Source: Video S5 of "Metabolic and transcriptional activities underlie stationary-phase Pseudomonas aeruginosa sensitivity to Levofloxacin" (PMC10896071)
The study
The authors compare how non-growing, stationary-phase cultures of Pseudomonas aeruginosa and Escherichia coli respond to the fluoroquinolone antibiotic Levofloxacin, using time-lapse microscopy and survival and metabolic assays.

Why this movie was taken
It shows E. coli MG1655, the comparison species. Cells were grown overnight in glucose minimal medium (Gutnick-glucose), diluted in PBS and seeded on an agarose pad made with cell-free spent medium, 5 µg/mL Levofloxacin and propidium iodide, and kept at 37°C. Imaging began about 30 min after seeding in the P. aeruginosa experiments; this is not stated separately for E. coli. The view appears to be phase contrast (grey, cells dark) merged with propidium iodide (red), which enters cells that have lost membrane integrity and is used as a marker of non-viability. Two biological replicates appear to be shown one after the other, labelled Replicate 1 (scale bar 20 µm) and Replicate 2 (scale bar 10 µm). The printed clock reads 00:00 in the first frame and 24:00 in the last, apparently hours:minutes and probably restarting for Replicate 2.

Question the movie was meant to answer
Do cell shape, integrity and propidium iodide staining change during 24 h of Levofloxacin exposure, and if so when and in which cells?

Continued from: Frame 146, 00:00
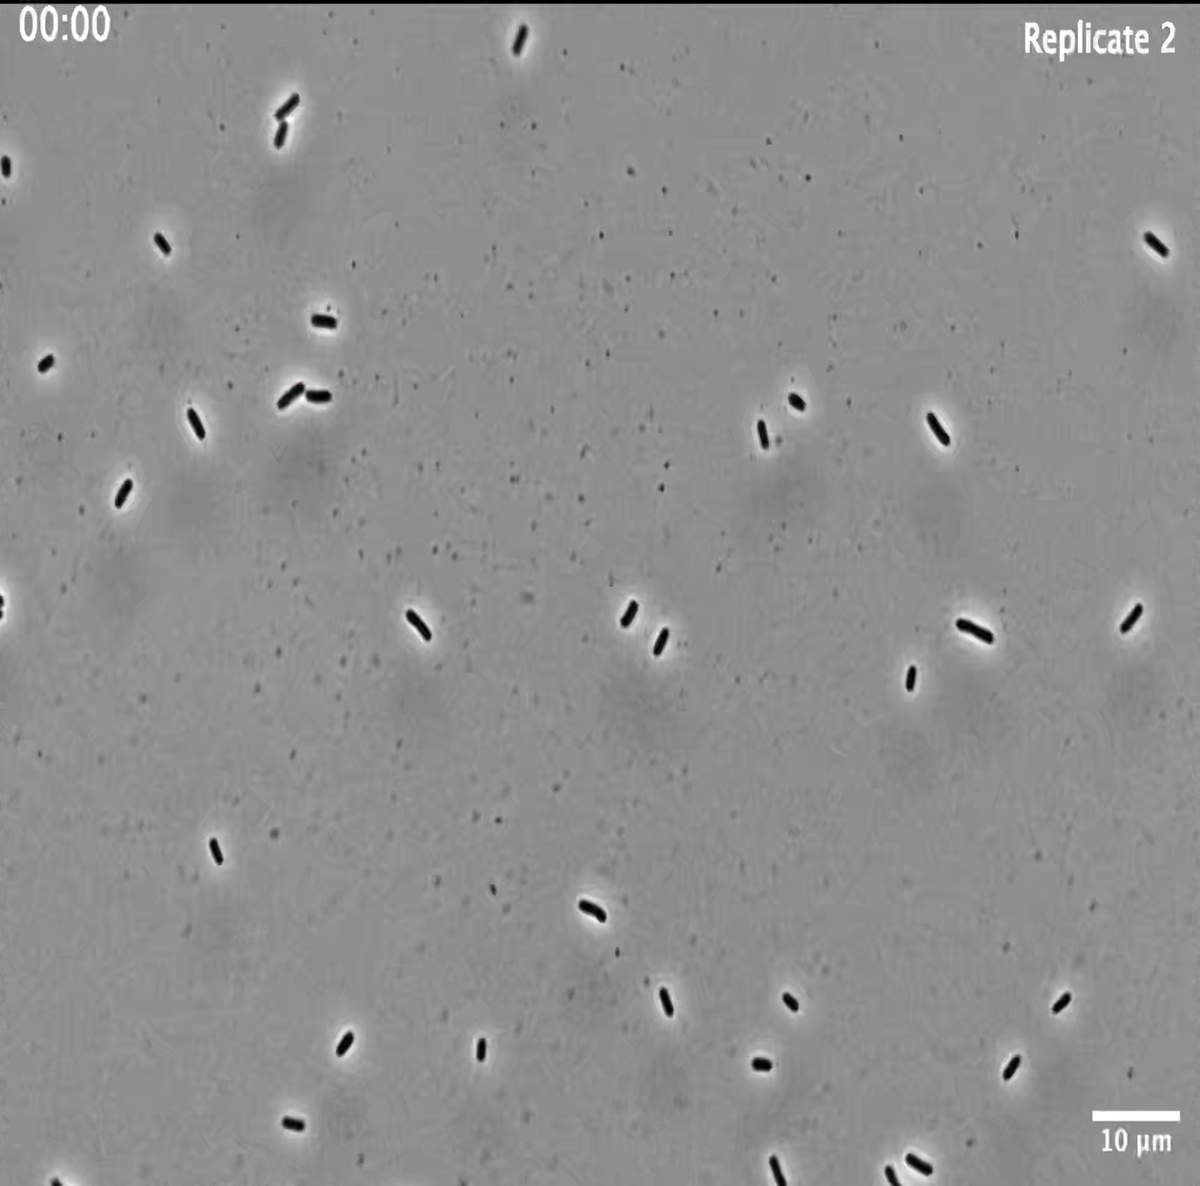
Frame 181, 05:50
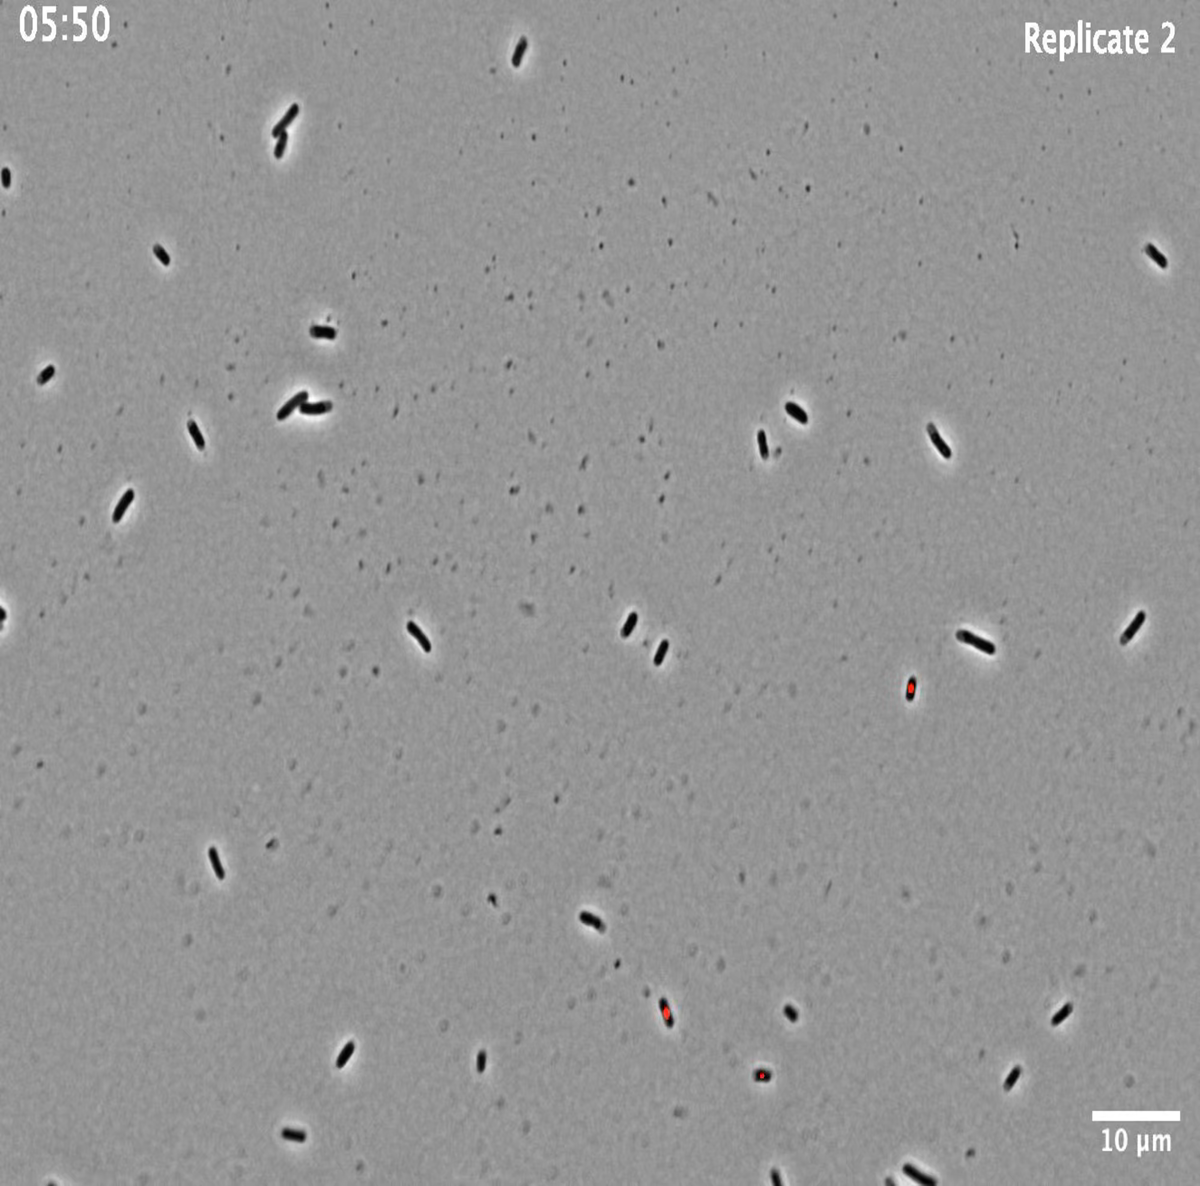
The E. coli in this second culture first grow a little, then collapse inward. Many rods lengthen early: one short dye-free rod goes from about 1.8 to 2.7 µm, and members of both touching pairs grow until their poles overlap. Then, at scattered times between about 1 and 5 h, at least a dozen rods lose dark cytoplasm from one pole within roughly 10 min, leaving a pale cap. As in Replicate 1, this looks like plasmolysis from lost turgor, probably because the inner membrane leaks solutes. The scatter rules out a focus change or a shift in the whole pad.

Three rods become lastingly permeable to propidium iodide, at about 2:40, 3:20 and 4:10. At least two had shortened first, so loss of turgor probably precedes the larger leak. One of the three had lengthened by about 15% beforehand, so growth does not protect. Their dye sits centrally and spares the poles, probably on a compact nucleoid, and none touches another cell. A fourth rod, at the edge of the field, holds faint dye for about half an hour around 4:30 and is clear again by 4:50, which suggests that a small leak can reseal. Both members of each pair still exclude dye.

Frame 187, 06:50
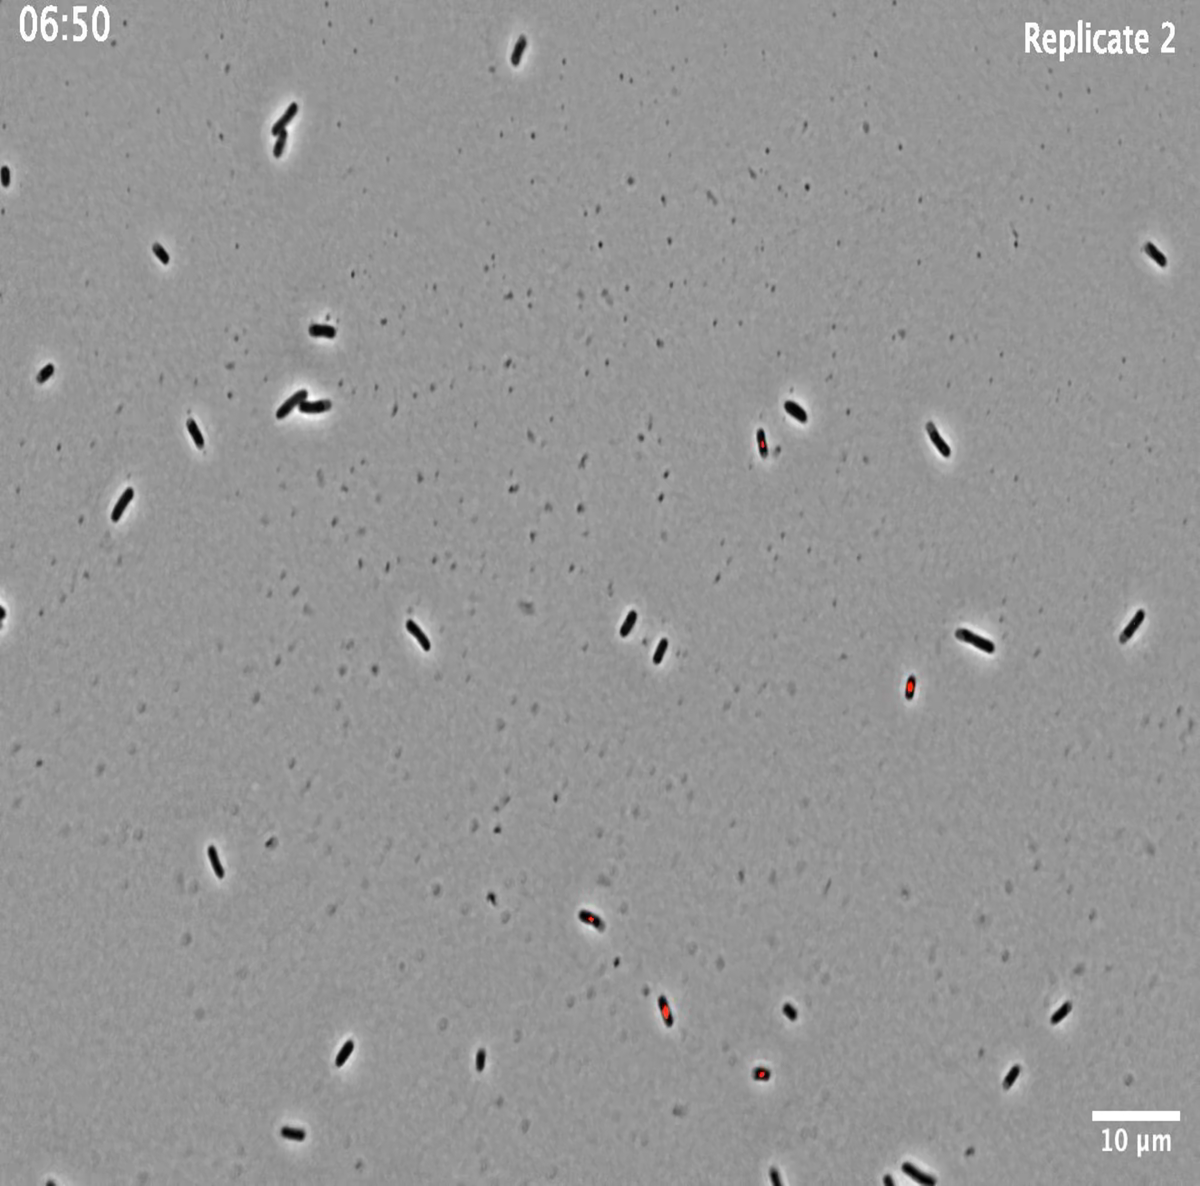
Two more E. coli lose their membrane barrier within this hour, bringing the total to five of about 30 cells. One, in the lower half of the field, first shows propidium iodide at about 6:00; the other, beside an unstained neighbour, does so at about 6:30. Both had already drawn dark cytoplasm back from a pole 4-5 h earlier, so the dye barrier fails long after the apparent loss of turgor. An early leak of small solutes that only later widens enough for the dye would explain this order.

The two cells are far apart and fail separately, which fits damage reaching a limit inside each cell better than a shared change in the pad. The neighbour, about a cell length away, was among the rods that lengthened most without losing a pole, and it still excludes dye.

In both, signal begins as a small central spot, where the nucleoid probably binds most dye; the display cutoff may hide weaker signal elsewhere. In at least one earlier stained cell the patch becomes larger, suggesting that dye keeps entering. Neither new cell bursts or visibly shrinks further as it stains, so the wall still holds. The touching pairs exclude dye, and no further lengthening is evident.

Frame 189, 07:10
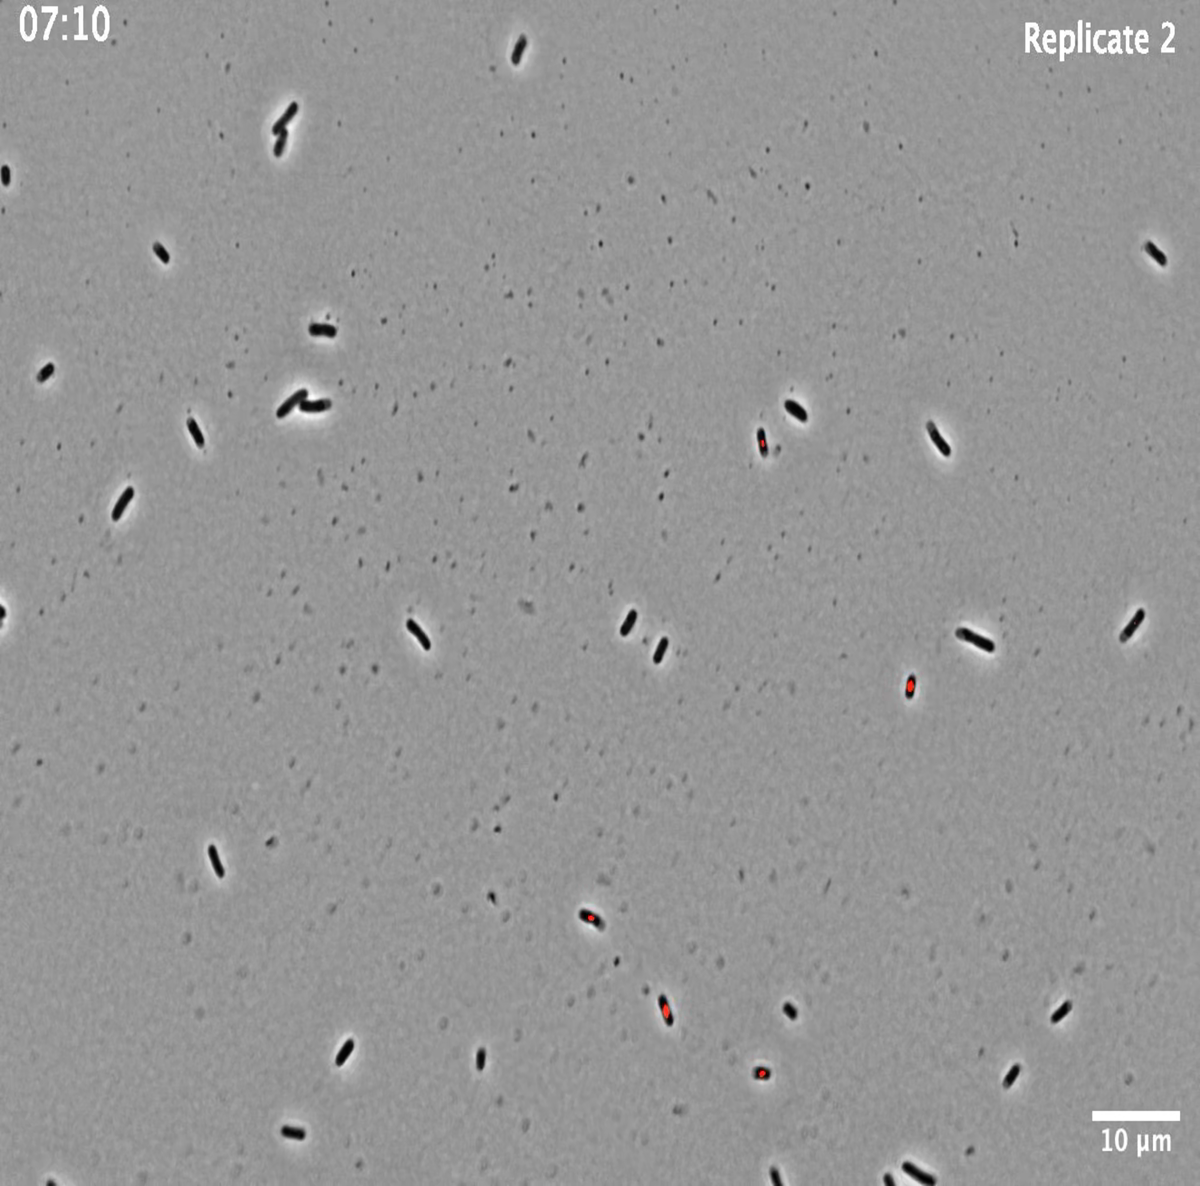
No further E. coli visibly loses its membrane barrier in these 20 minutes, so the two failures of the previous hour do not lead into a rapid, population-wide collapse. The same five rods hold propidium iodide. The two most recently breached cells still show only a small central spot, with no clear spread toward their poles. Dye entry therefore looks slow after the first breach, probably through a limited leak rather than wholesale rupture, although the display cutoff could hide weaker signal. Neither cell regains a dye-free interior, but the interval is too short to rule out resealing.

The unstained neighbour of one new cell and both touching pairs still exclude the dye. No rod visibly lengthens, swells or bursts, consistent with intact walls and little ongoing growth. Twenty minutes is short compared with the hours separating many failures, so this pause does not show that Levofloxacin damage has stopped accumulating inside the dye-free cells.

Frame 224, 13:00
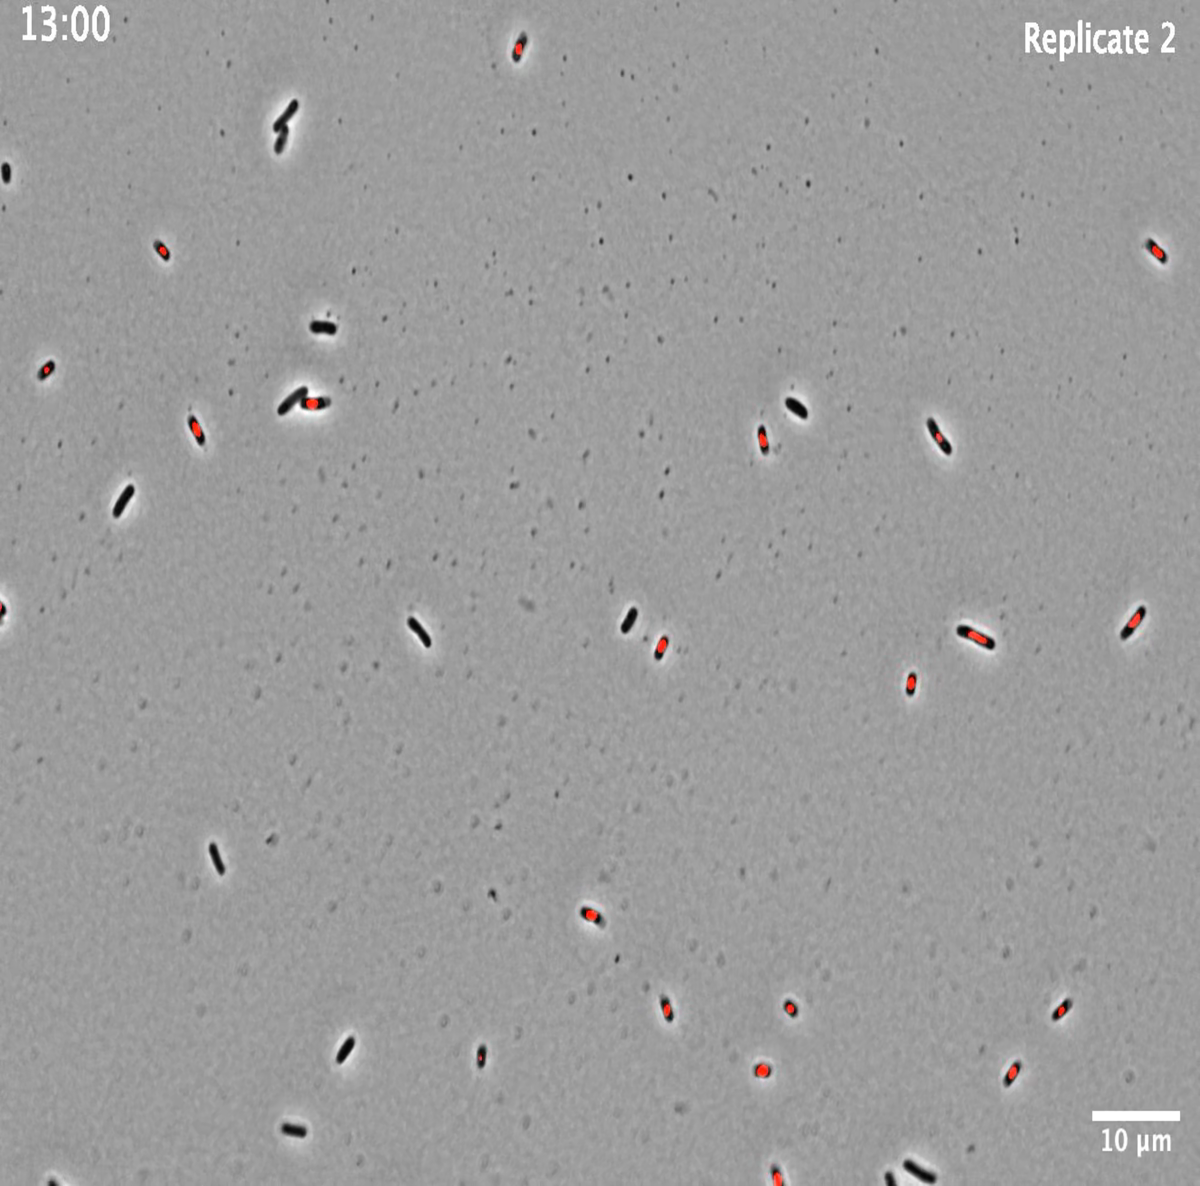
Membrane failure now spreads through much of this culture: roughly 20 of some 35 E. coli hold propidium iodide, against five at 7:10. The new breaches fall between 7:20 and about 12 h, one after another, with almost none in the last hour. At least nine of the new cells had drawn cytoplasm back from a pole 3-10 h earlier, so that collapse marks most of the cells that go on to stain. Levofloxacin damage probably starts the leak, though starvation stress could contribute without a drug-free control.

Three rods whose pole had also paled fill it again, by about 6 to 9 h, and remain dye-free. The collapse can therefore reverse, probably when the membrane reseals and turgor returns.

In one touching pair, the member with a pale pole since about 4:30 stains by 8:00, while its partner, with no such change, still excludes dye; the other pair stays intact. Contact and probable sisterhood do not impose a shared fate.

The longest rod refills its pale pole within a frame near 10:10, as a trace of dye appears, and has a bright axial band by 12:00. Cytoplasm probably spreads back into the gap as the barrier fails. Most stained cells fill further and none bursts.

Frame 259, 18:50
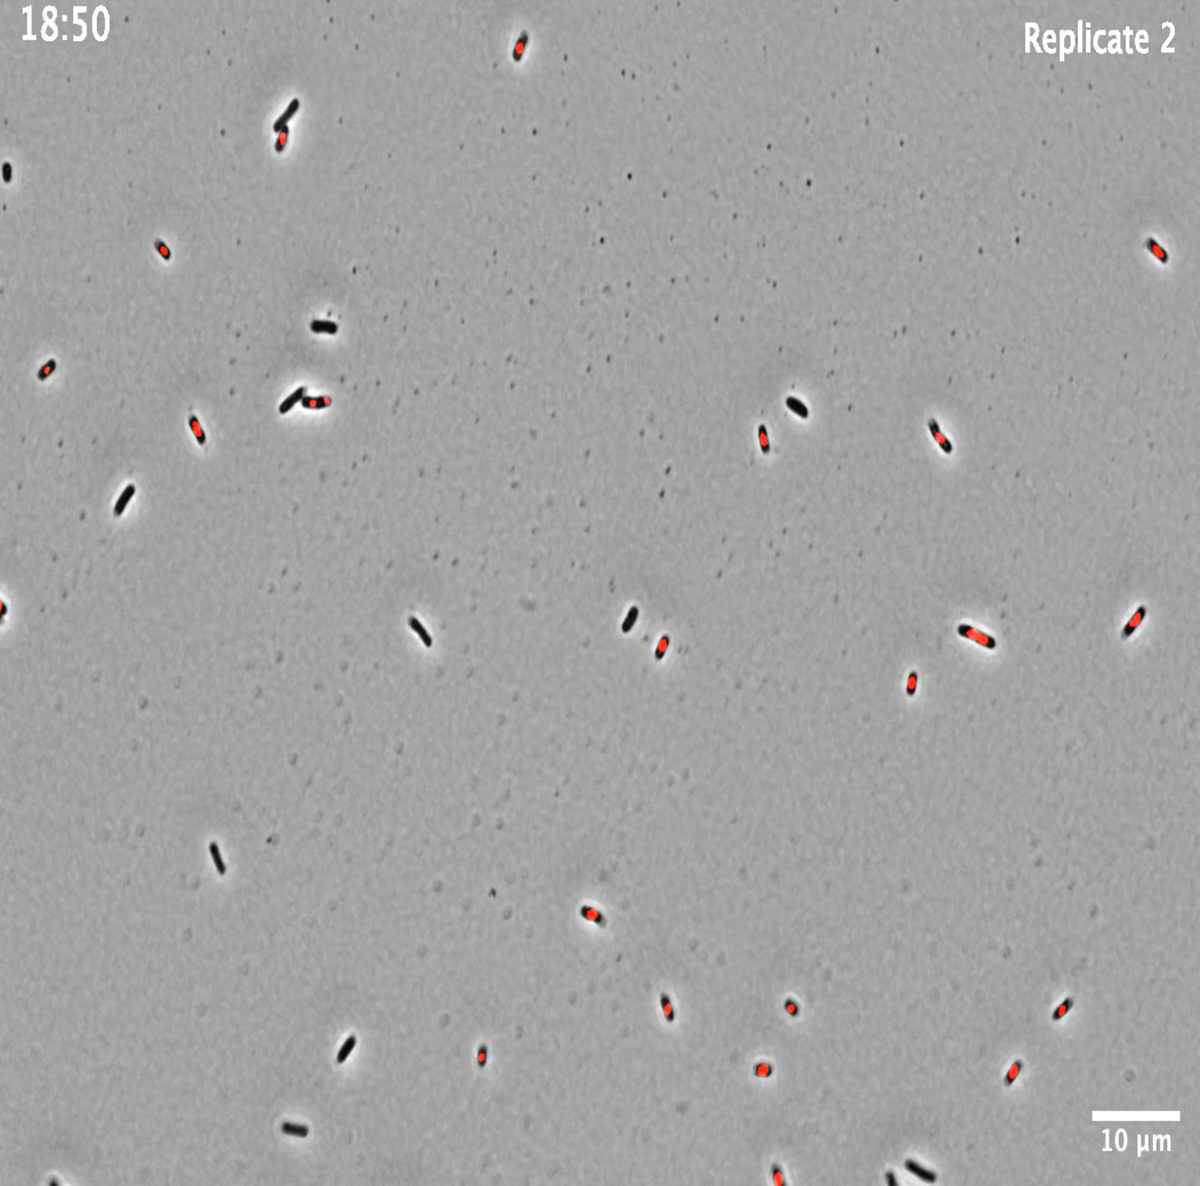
Membrane failure has almost stopped spreading: only one more E. coli clearly breaches in nearly six hours, against about sixteen in the previous six. About fourteen rods still exclude propidium iodide, so the culture now looks split into cells that have failed and cells that resist. The most vulnerable cells may already be lost, while the rest may carry less DNA damage or have too little energy and replication to turn it lethal.

The new failure is the lower member of the upper touching pair. It grows paler for hours, then stains from about 15:10 while its partner stays intact. Each pair therefore now holds one breached and one intact cell, which strengthens the case that contact or probable sisterhood does not set timing.

Already breached cells keep changing: a small, weakly stained rod brightens, and the stained member of the other pair gains a second patch from about 15:00 at the very pole its cytoplasm had left about ten hours earlier. Nucleic acid, or cytoplasm carrying it, has probably moved back into that gap, so this is unlikely to be an ordinary second nucleoid lobe. None clears its dye, bursts or lengthens. One unstained rod toward the lower left also pales, perhaps losing contents slowly.

